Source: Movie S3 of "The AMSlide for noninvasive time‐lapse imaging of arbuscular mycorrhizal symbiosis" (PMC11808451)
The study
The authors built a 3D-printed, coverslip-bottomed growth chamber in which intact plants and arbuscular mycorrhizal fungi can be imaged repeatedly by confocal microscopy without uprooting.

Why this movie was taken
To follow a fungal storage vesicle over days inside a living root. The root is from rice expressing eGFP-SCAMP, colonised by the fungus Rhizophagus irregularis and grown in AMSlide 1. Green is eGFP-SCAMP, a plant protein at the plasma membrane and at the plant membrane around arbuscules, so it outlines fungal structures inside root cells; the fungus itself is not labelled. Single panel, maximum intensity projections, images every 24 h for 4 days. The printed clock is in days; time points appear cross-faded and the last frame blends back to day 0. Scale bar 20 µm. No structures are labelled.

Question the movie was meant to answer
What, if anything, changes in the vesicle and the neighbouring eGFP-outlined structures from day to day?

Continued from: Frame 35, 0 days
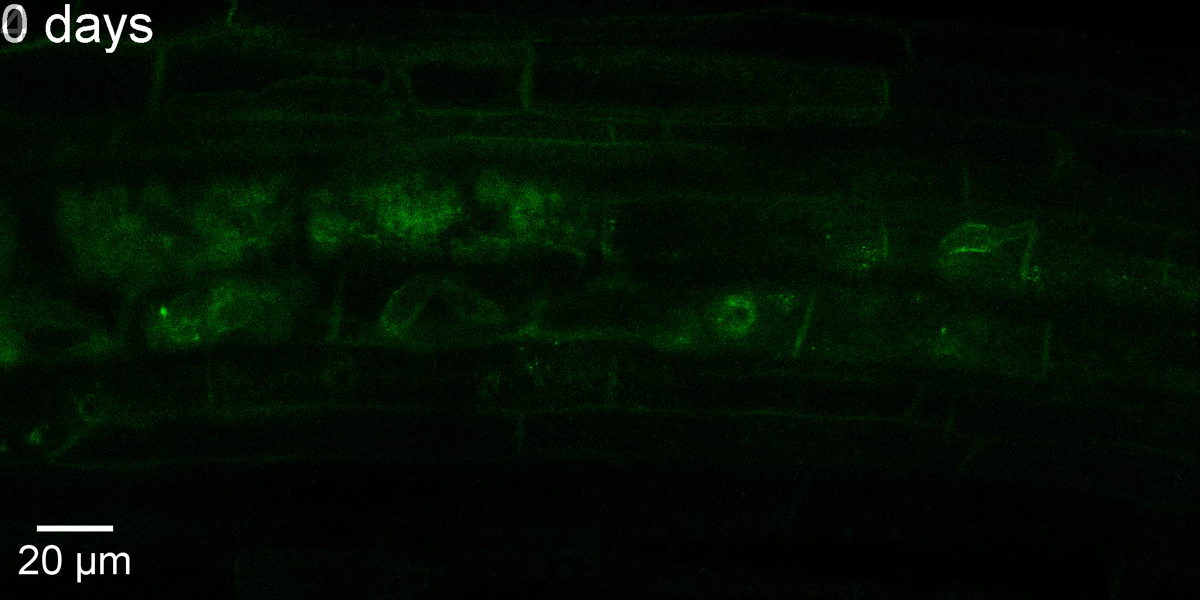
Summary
Rice cortical cells host the fungus by building membrane around its branches, then dismantling that membrane while mostly, it seems, staying alive. eGFP-SCAMP shows this cycle running on a separate schedule in each cell. At day 0, two neighbouring cells hold well-branched arbuscules, while the adjacent main file holds only smooth limbs, probably arbuscule trunks, and a ring. By day 1 the first pair has nearly emptied, and several main-file cells, a pouch-bearing cell and a pair in the file beyond have filled with granular signal. By day 2 that last pair has emptied again and some main-file cells are retracting, while others brighten into coarse clumps. By day 3 most signal has drawn into patches, including an intense lobed mass about 12 µm across, probably a collapsed arbuscule. By day 4 this has faded, and a large spindle free of signal has expanded where one of the first arbuscules stood, squeezing the main file. It is probably the storage vesicle. Arbuscules therefore rise and decline within one to four days, in line with the mostly one- to two-day lives measured elsewhere with this marker (PMC13282384). The closing return to day 0 is a loop, not recolonisation.

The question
The movie shows both changes, though the fungus itself is unlabelled. The neighbouring arbuscule membranes fill cells between days 0 and 1, decline unevenly from day 2 and largely clear by day 4. The likely vesicle appears as a dark spindle, about 80 by 25 µm at day 4. The same space holds an arbuscule at day 0, is empty at days 1 to 2 and still looks ordinary at day 3, so most visible growth falls in the last day. A membrane line at day 3 already lies where the spindle's tapered end will be, so expansion may have begun by then. The main-file cells beside it narrow from about 16 to 9 µm, and its tip passes the end wall, which fits a swelling fungal body better than a collapsed cell. A gas space or swollen vacuole cannot be fully excluded. The ring, about 10 µm across, keeps its place and size and is more likely a nucleus or trunk.

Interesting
1. The spindle swells where an arbuscule collapsed days earlier, while arbuscules beside it are being cleared. The fungus may move lipid out of dying arbuscules into a nearby store; oil droplets have been reported around arbuscule collapse (PMC5784984). I am fairly sure of the place and timing, but the lipid link is a guess. Hourly imaging with a fungal wall label and a lipid dye would test it.

2. Several main-file cells fill within the same day, yet empty out of step. Fungal entry may be coordinated along a hypha while each host cell times its own collapse. I am fairly sure of the pattern, less of the cause. Hourly imaging with a labelled fungus and a reporter for arbuscule-degradation genes would test it.

3. The main-file cells nearest the spindle are flattened within a day, yet their cross-walls still carry labelled membrane. A vesicle may press on living hosts and perhaps hasten loss of their arbuscules, although those arbuscules were already retracting by day 2. I am moderately sure of the compression and unsure of any effect. A viability dye and a cell-wall label through the depth of the root would show whether the squeezed cells live and whether the vesicle lies between or inside cells.

